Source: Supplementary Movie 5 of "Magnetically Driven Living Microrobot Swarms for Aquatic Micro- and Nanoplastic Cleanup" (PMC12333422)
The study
The authors use living magnetotactic bacteria (Magnetospirillum magneticum strain AMB-1, called "MTB biobots"), which contain chains of magnetic crystals and swim with flagella, and test them with micro- and nanoplastics in water under external magnetic fields.

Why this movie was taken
It belongs to the tests with plastics from commercial products. Bacteria were first mixed with the plastics under magnetic actuation; a static field from an external neodymium magnet was then applied. Left panel: bacteria with fragments ground from PET water bottles. Right panel: bacteria with particles from a body scrub. The plastics of interest are about 10 µm across. Optical microscopy (the methods describe an inverted microscope with a 50× objective); no fluorescent marker is described for this movie. Black arrows labelled "Magnetic field" give the field direction; the yellow and red lines are added tracking overlays. Labelled "Real time"; no clock is visible in the frames supplied. Scale bars 10 µm. A title card opens the file.

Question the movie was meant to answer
How do the plastics mixed with bacteria behave under a static magnetic field, and do the two plastic types differ?

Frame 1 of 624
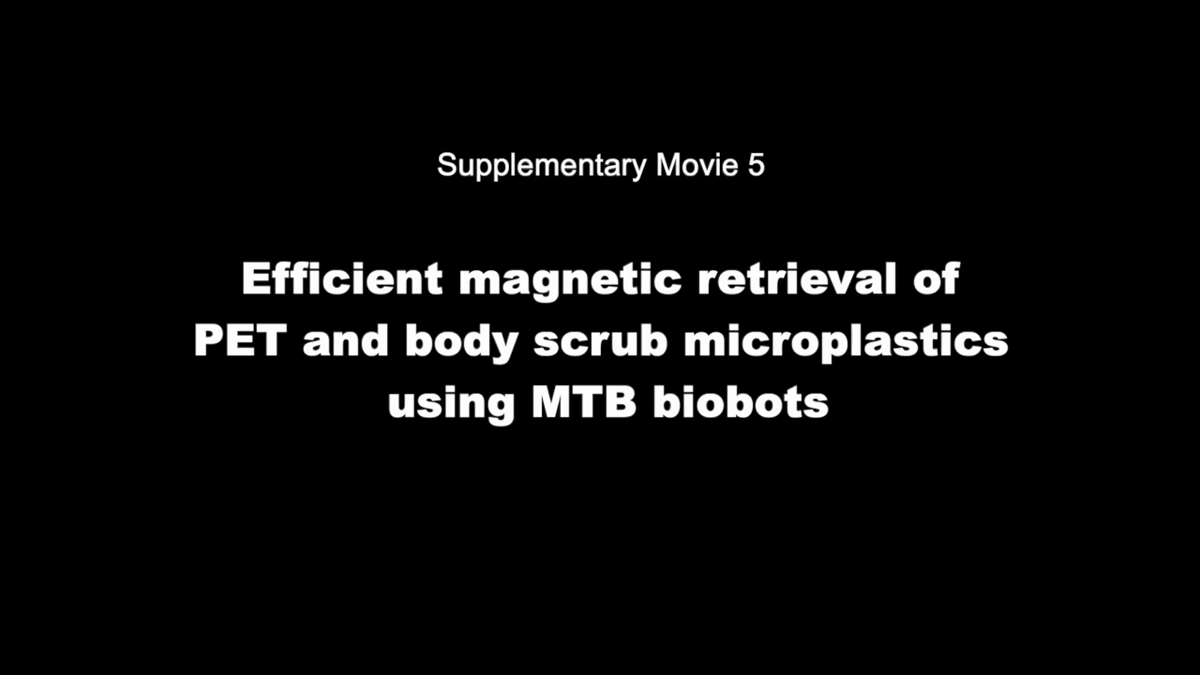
The working part of this system is *Magnetospirillum magneticum* AMB-1, a spiral, micrometre-scale bacterium. From other work, each cell carries membrane-bound magnetite crystals, the magnetosomes, which the actin-like protein MamK helps hold in a chain along the cell axis. The chain acts as a compass needle: a field exerts torque on it and turns the whole cell, while rotating flagella at the poles supply the thrust. In nature, this alignment probably simplifies the oxygen-guided search for low-oxygen water.

The experiment asks whether bacteria already mixed with plastic can carry it under a static field. The cargo, PET fragments or body-scrub particles about 10 µm across, is larger than a cell, so moving it would probably take several attached or entangled bacteria. Two forces could contribute: flagellar thrust steered along the field, and the magnet's field gradient pulling on the magnetosomes. A uniform field would only align cells. Fluid drift could also carry particles, so motion along the field would not by itself prove bacterial propulsion.

This frame is only the title card, so neither cells nor plastics are visible and their starting state is unknown. Its phrase "efficient magnetic retrieval" is the authors' conclusion, still to be tested against the movement in both panels.

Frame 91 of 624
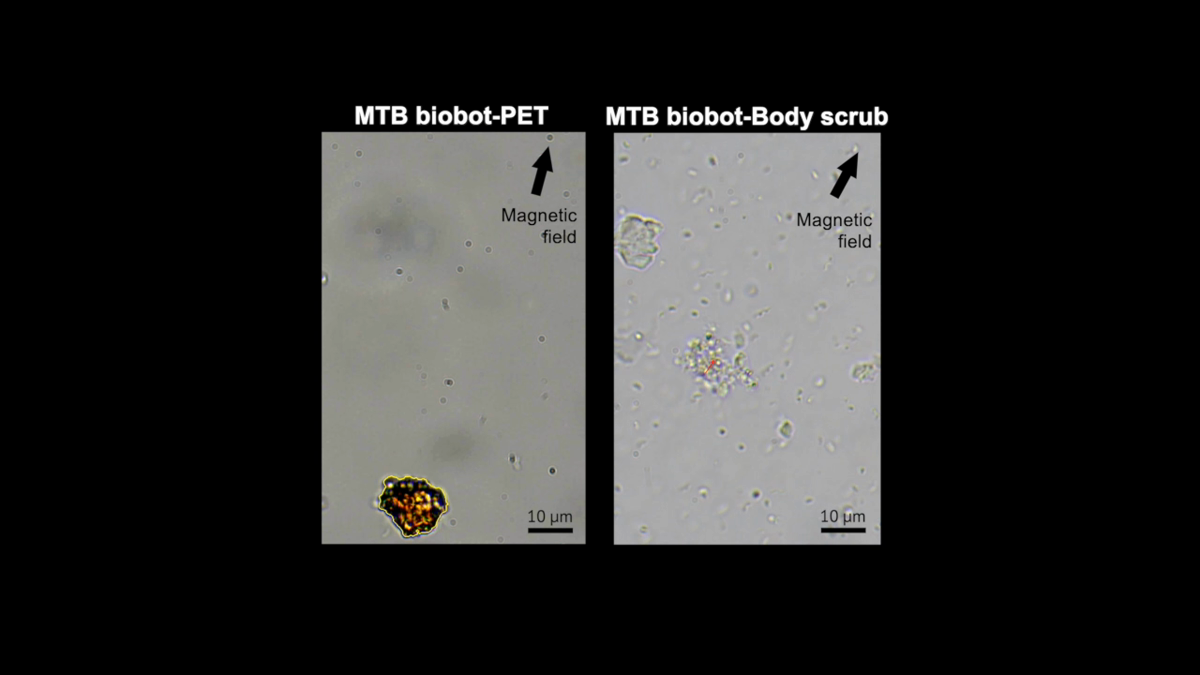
The bacteria and their cargo are now in view. In the body-scrub panel, thin wavy bodies a few micrometres long fit spiral AMB-1 cells. Several lie roughly along the field, as magnetosome torque would produce, but others lie across it, so alignment is incomplete or some are not responsive cells.

The tracked body-scrub cargo is a loose, granular cluster nearly 20 µm across, probably scrub grains mixed with bacteria. The PET fragment is compact and about 15 µm wide; any attached cells cannot be resolved against its dark body. An open cluster might trap cells among its grains, while PET offers mainly its outer surface.

I earlier suggested several cells would be needed, but Stokes drag on a 15 µm body at 1 µm/s is only about 0.1 pN, within reach of one or a few swimmers.

The short track along the field hints at motion, but one view cannot establish it. Untracked particles nearby can later test for drift.

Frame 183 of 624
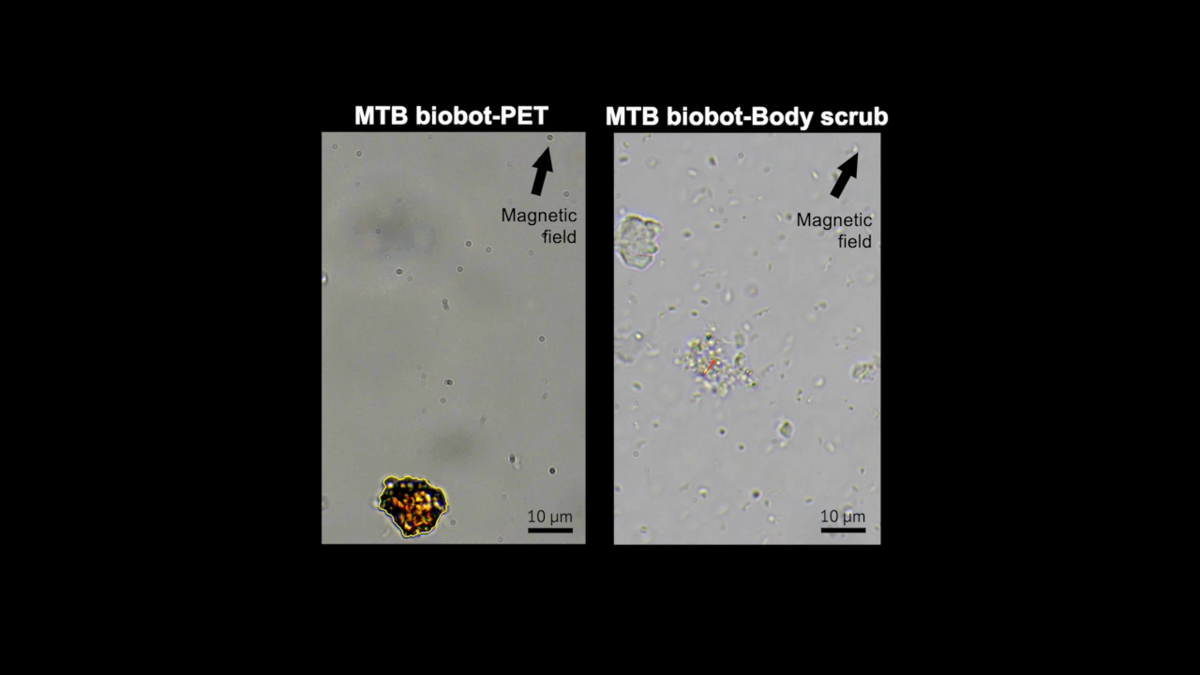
Neither the bacteria nor the plastics visibly moved over this interval. The PET fragment and the body-scrub cluster hold their position and shape, and so do the thin wavy cells and the small specks around them.

That stillness is too complete to read as resting biology. Free micrometre-sized bodies in water, even dead cells, should jiggle by Brownian motion, roughly a micrometre in a second, and from other work swimming AMB-1 cover 10 to 30 µm in that time, depending on the medium (PMC10016748). Cells stuck to the glass could stay put, but hardly every object in two separate samples. The sequence is therefore almost certainly held on a still image, so it says nothing yet about thrust, magnetic pull or drift.

The short mark on the scrub cluster, about 3 µm long, does not lengthen either. If it is a track, it records motion from before this still and cannot be checked here.

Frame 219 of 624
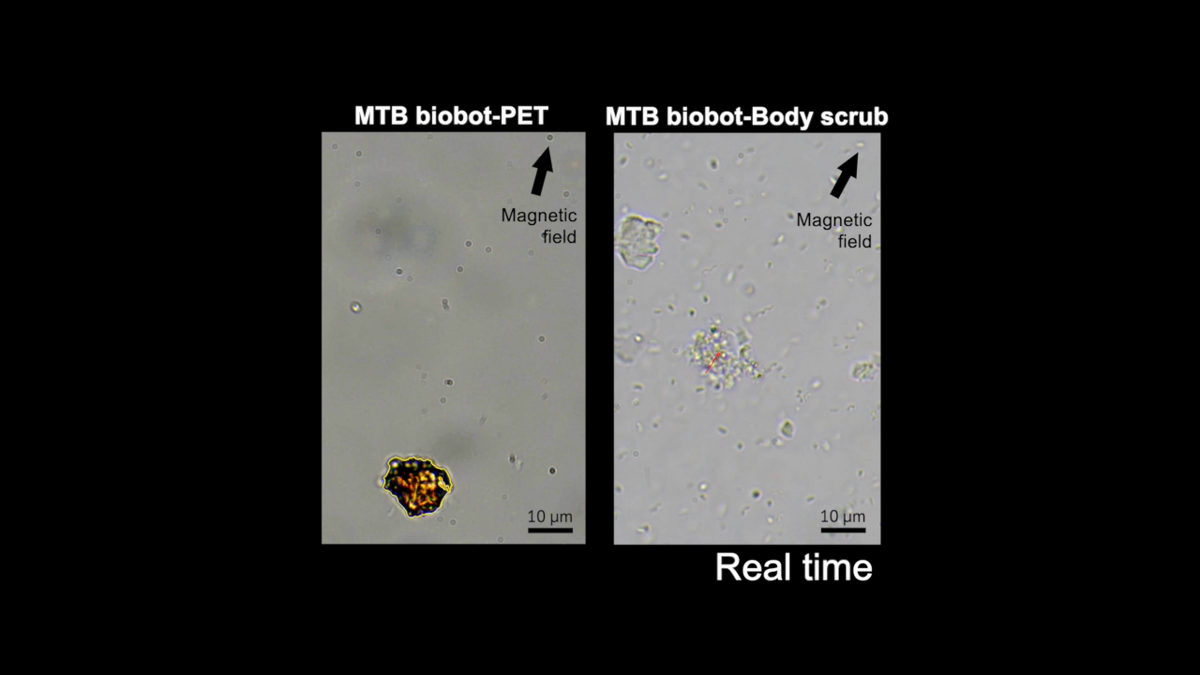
The bacteria-laden plastics now move in both panels, following a still opening. The PET fragment travels about 4.5-5 µm almost exactly along the field, steadily and without visible turning. The scrub cluster goes only about 2 µm, within 10° of its field.

A constant speed is what a constant force gives at this scale, where drag dominates. If playback is about 30 frames per second, PET moves near 5-6 µm/s, needing roughly 1 pN, which a few aligned swimmers could probably supply. Gradient pull on many magnetosomes would look the same, as no propelling cells can be resolved.

Free bodies in the scrub sample give a sharper test. Many small cells only jiggle in place, but most of those that travel are faint, often out of focus, and stream roughly against the field at about 6-7 µm/s, opposite to the cluster. From other work, AMB-1 shows no preferred polarity along the field (PMC10016748), so such one-way traffic suggests a counter-current at another depth more than swimming. A shared drift therefore does not explain the cluster's advance. Larger clumps beside it stay, so perhaps they carry few bacteria or adhere.

Near PET most specks stay put, though they may be stuck to the glass, and one bright round body crosses nearly perpendicular to the field, faster than PET.

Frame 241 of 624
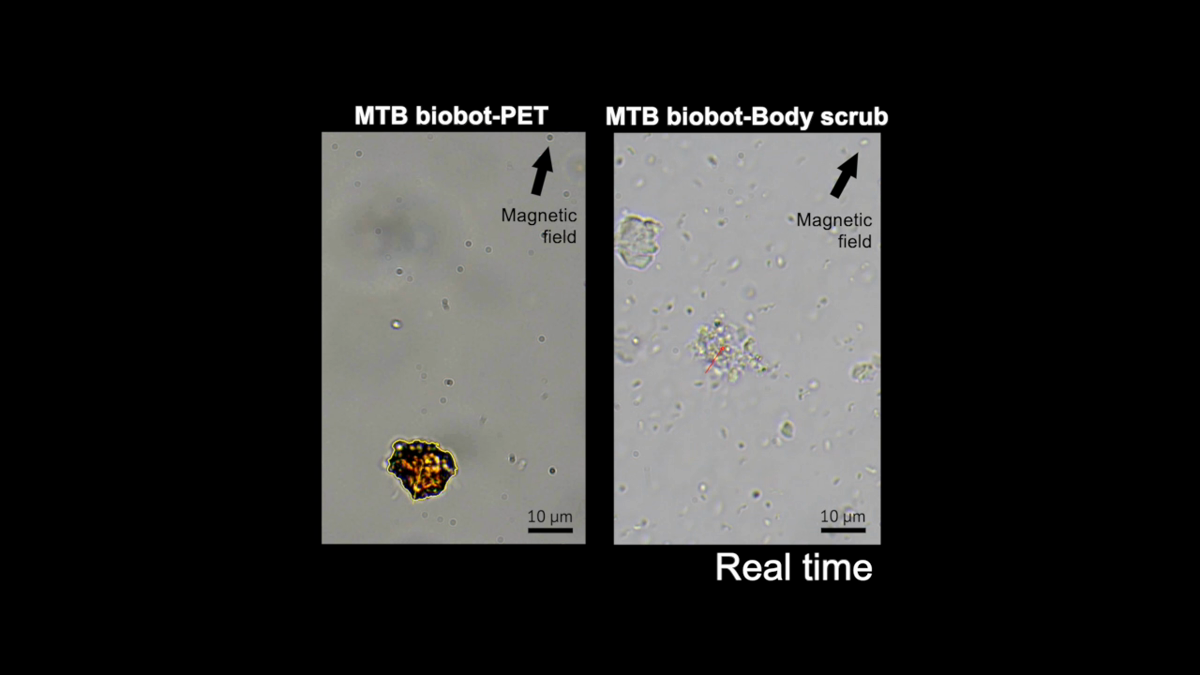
The bacteria-laden PET keeps its steady course, advancing about 4 µm along the field at 5-6 µm/s if playback is 30 frames per second, without visibly turning. Off-centre flagellar thrust would tend to spin a fragment, so its fixed heading suggests that magnetosomes on attached cells add up to a net magnetic moment that the field holds in place, though a symmetric pull would also do this.

The scrub cluster moves a little over 1.5 µm and keeps its shape, close to the field direction. At about 40% of the PET speed, it probably carries less net force or drags more, perhaps near the glass or against the opposing stream of free bodies, which continues around it.

Gradient pull looks costly: with moments of roughly 1-7 × 10⁻¹⁶ A·m² per AMB-1 cell (PMC3861366) and an assumed 10 T/m, 1 pN would take at least a hundred and perhaps a thousand cells, against a few swimmers.

The bright round body travels straight at about 13 µm/s, nearly perpendicular to the field, so it is probably not a field-aligned swimmer and could be drifting at another depth.

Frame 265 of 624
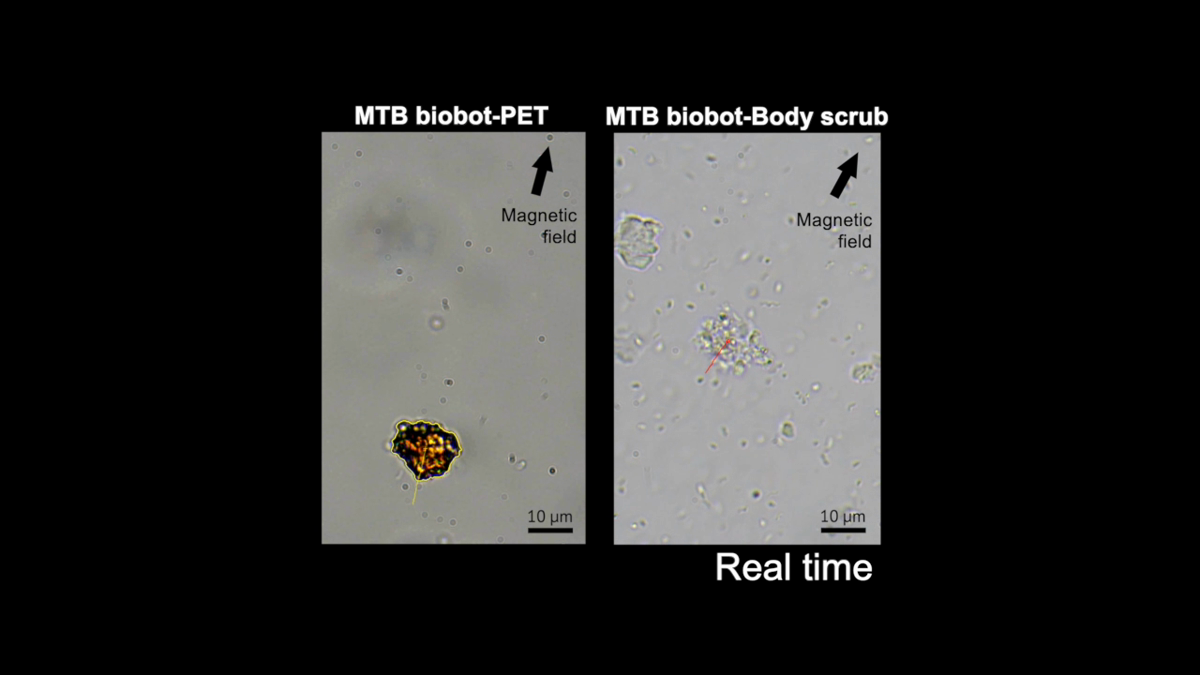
The bacteria-laden PET keeps being hauled along the field at a constant rate, about 4.5 µm this interval, or 5–6 µm/s at an assumed 30 frames per second. Its surface pattern does not rotate, so net force and orientation both hold steady, as expected if many attached cells average out their individual swimming, though magnetic pull would give the same result. The scrub cluster advances nearly 2 µm, now close to parallel with its field and without losing grains, so its attachments withstand the drag.

As PET advances, it uncovers a speck that stays where it was. Such specks probably lie on the glass or in the optics, which makes them weaker evidence against drift than I implied.

The bright round body crosses another 9 µm and blurs as it leaves focus, so it is changing depth, supporting unattached motion in a different layer. A small body briefly enters at PET's field edge and retreats; it could be a reversing swimmer, but its identity is unclear.

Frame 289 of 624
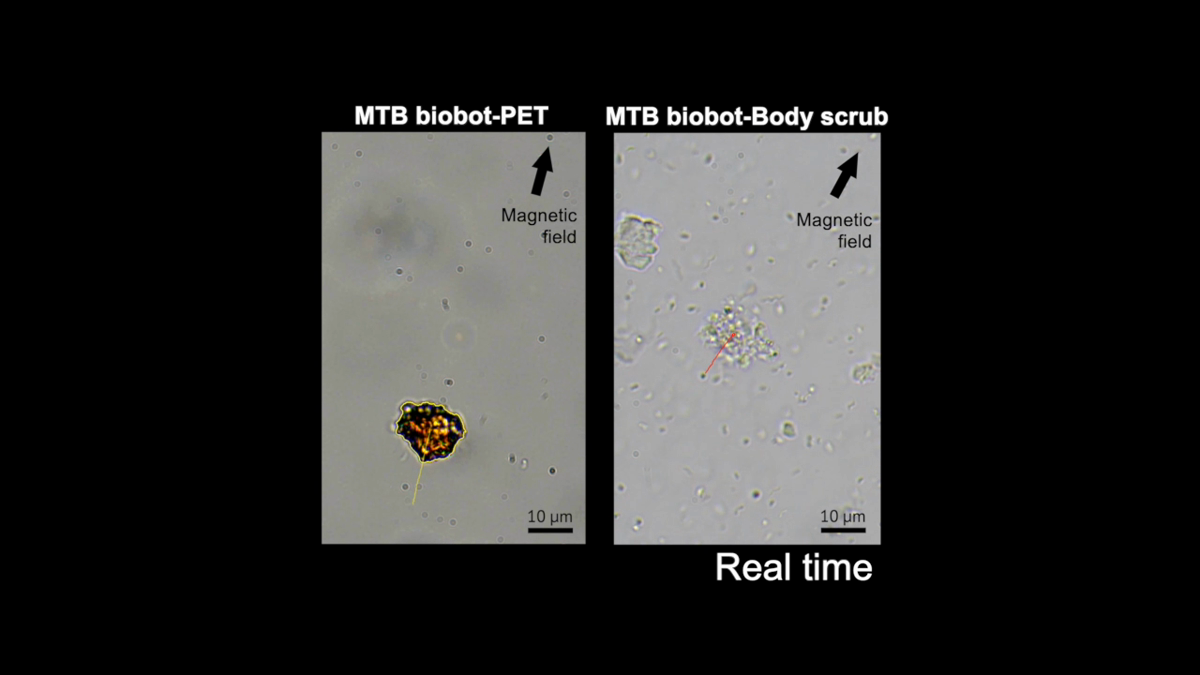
The bacteria-laden PET remains under a nearly constant net force, moving about 4.5 µm along the field, or 5-6 µm/s at an assumed 30 frames per second, with no visible rotation or change in surface pattern. Its steadiness means attached cells, if they are driving it, do not reverse or detach in large numbers together. It also shows no clear acceleration, so any gradient pull is roughly uniform over this short path.

The scrub cluster advances a little under 2 µm broadly along its field and stays together, while the larger clump beside it remains still. The difference between cargoes therefore persists, but one cluster per plastic cannot show that material is the cause.

The bright round body keeps defocusing, but its pace is uneven: it nearly pauses midway, then resumes across and somewhat against the field. A steady flow at one depth would carry it evenly, so either it is passing between layers that move at different speeds, as its loss of focus allows, or it is a weakly aligned swimmer. Brownian jostling is too small to produce moves of several micrometres.

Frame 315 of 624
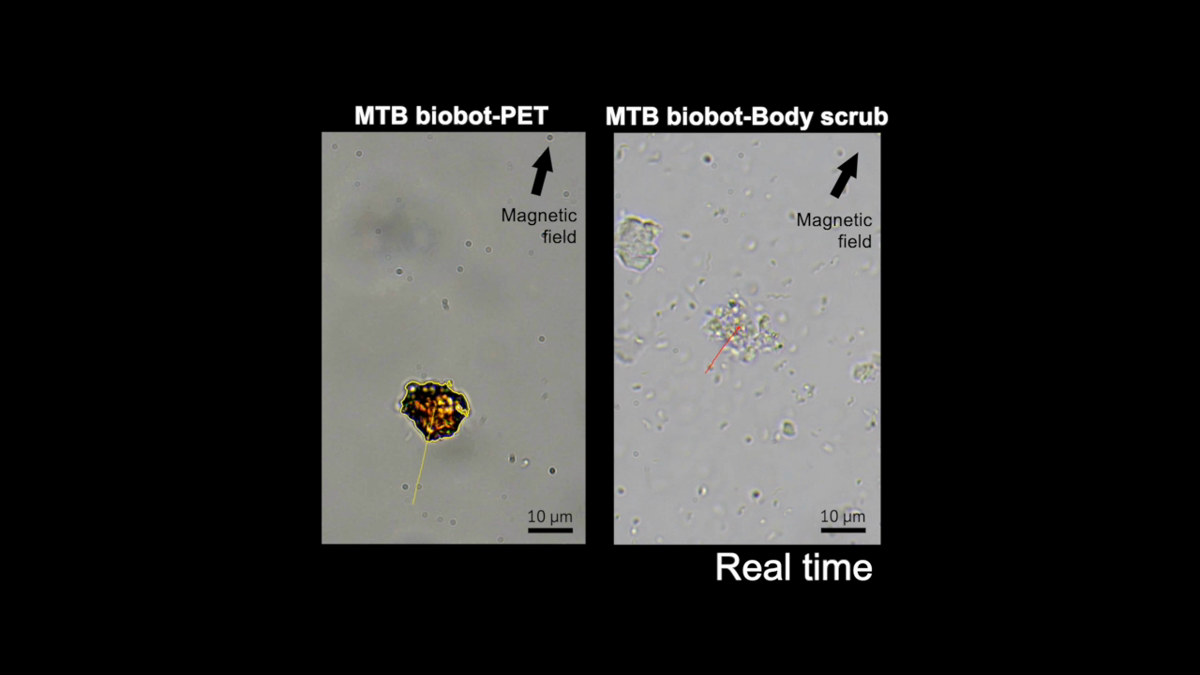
The bacteria-laden PET is still under a nearly constant net force, advancing another 4.5 µm along the field (about 5 µm/s at an assumed 30 frames per second) without turning. Its leading edge has now reached a small stationary speck. It neither slows nor visibly pushes the speck, so the two probably lie at different depths, or the speck is not in the sample plane. The new kinks in the traced outline, one of them beside this speck, are probably tracing errors, because the fragment's body and surface pattern are unchanged; they do not show cells detaching.

The scrub cluster creeps about 1.5 µm, still somewhat sideways to its field, and holds together. Grains along one flank look slightly rearranged, perhaps from flexing or a small tilt, which a loosely bound cluster would allow but rigid PET would not.

The defocused round body moves another 8 µm or so across and slightly against the field, nearly fading out. It remains independent of the PET's motion, and its identity is still unknown.

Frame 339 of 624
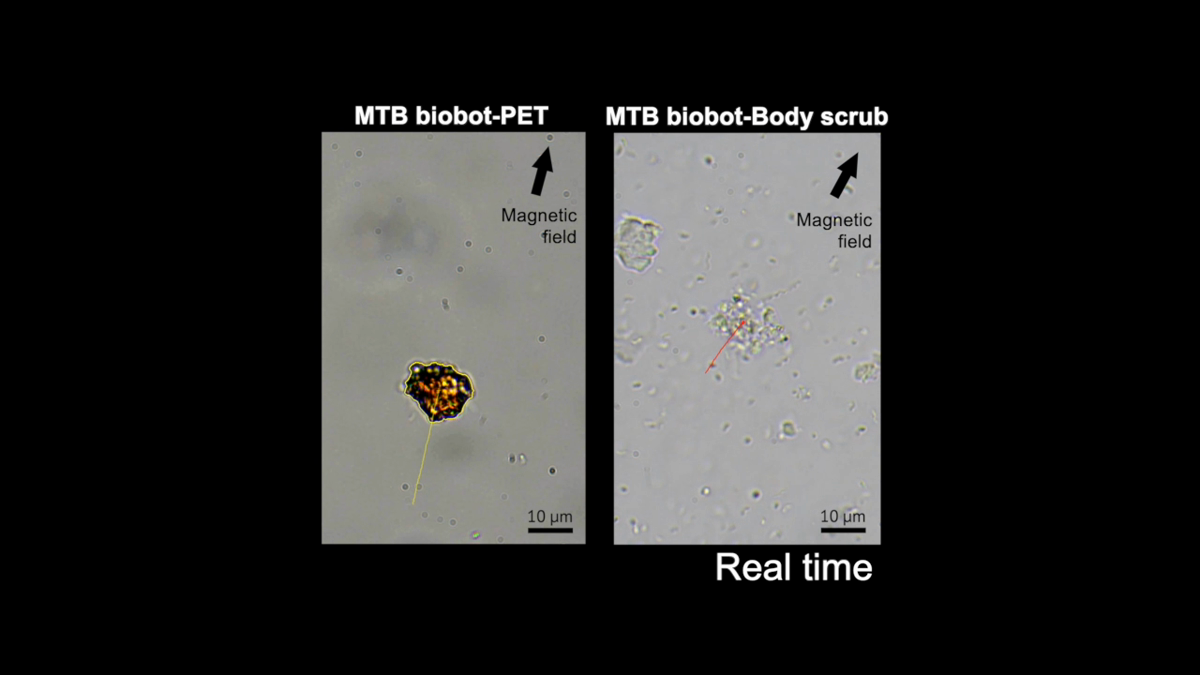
The bacteria-laden PET remains under a steady net force, advancing about 4.5 µm along the field (5-6 µm/s at an assumed 30 frames per second) without turning. The kink where its leading edge met the speck has gone and its body is unchanged, which supports my reading of a tracing error. A faint slender body off its trailing flank keeps pace; it could be an attached or entrained cell, but an optical fringe is also possible.

The scrub cluster moves about 1.5 µm, broadly along its field, so the slower transport persists. Just ahead of its leading flank lies a thin, wavy body of about 5 µm, shaped like a spiral AMB-1 cell. It is not a newcomer: it has been there since movement began, creeping forward while the cluster caught up and changing its tilt to the field. Now a shorter wavy body comes up and lines up with it end to end, so together they look like one filament about 10 µm long, oblique to the field. This could be two cells meeting, or only overlapping in view. Neither lies steadily along the field, so neither behaves like a strongly aligned swimmer pulling the cargo.

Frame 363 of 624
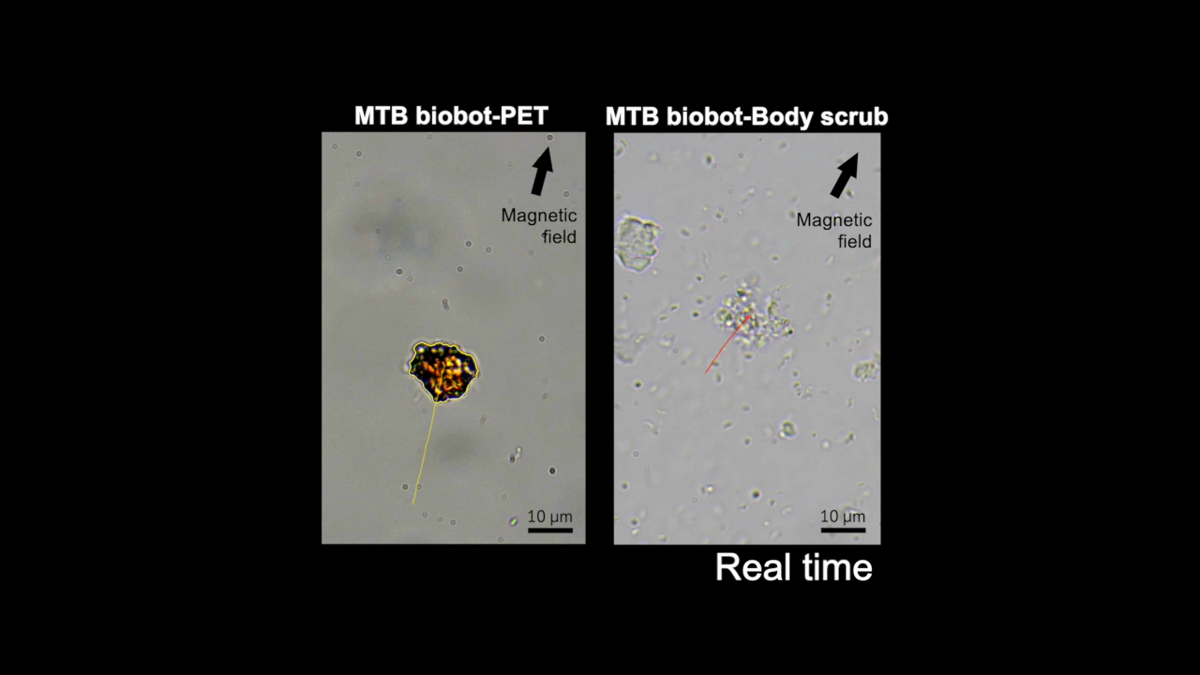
The bacteria-laden PET stays under steady net force, advancing about 4.5 µm along its field (5-6 µm/s at an assumed 30 frames per second) without turning. The faint slender body off its trailing flank still travels with it, which fits an attached cell, but a fringe of the fragment would do the same.

The scrub cluster advances nearly 2 µm and stays together, though its whole path runs roughly 9° off the field. Uneven drag on its irregular shape or weak flow could bias it. The wavy body at its leading flank has shortened again to about 5 µm but is still there, a steady distance ahead of the cluster. Having been caught up, it now advances with the cargo, so it is probably either loosely tethered to it or pushed along in front.

Away from the PET, a small bright body moves about 9 µm, mostly across the field and unevenly, while its appearance flickers as if tumbling. Nearer the fragment, one member of a pair of small bodies pivots about its stationary partner, probably jostled by Brownian motion or tethered. Neither follows the PET's course, so one uniform drift still does not explain its transport.

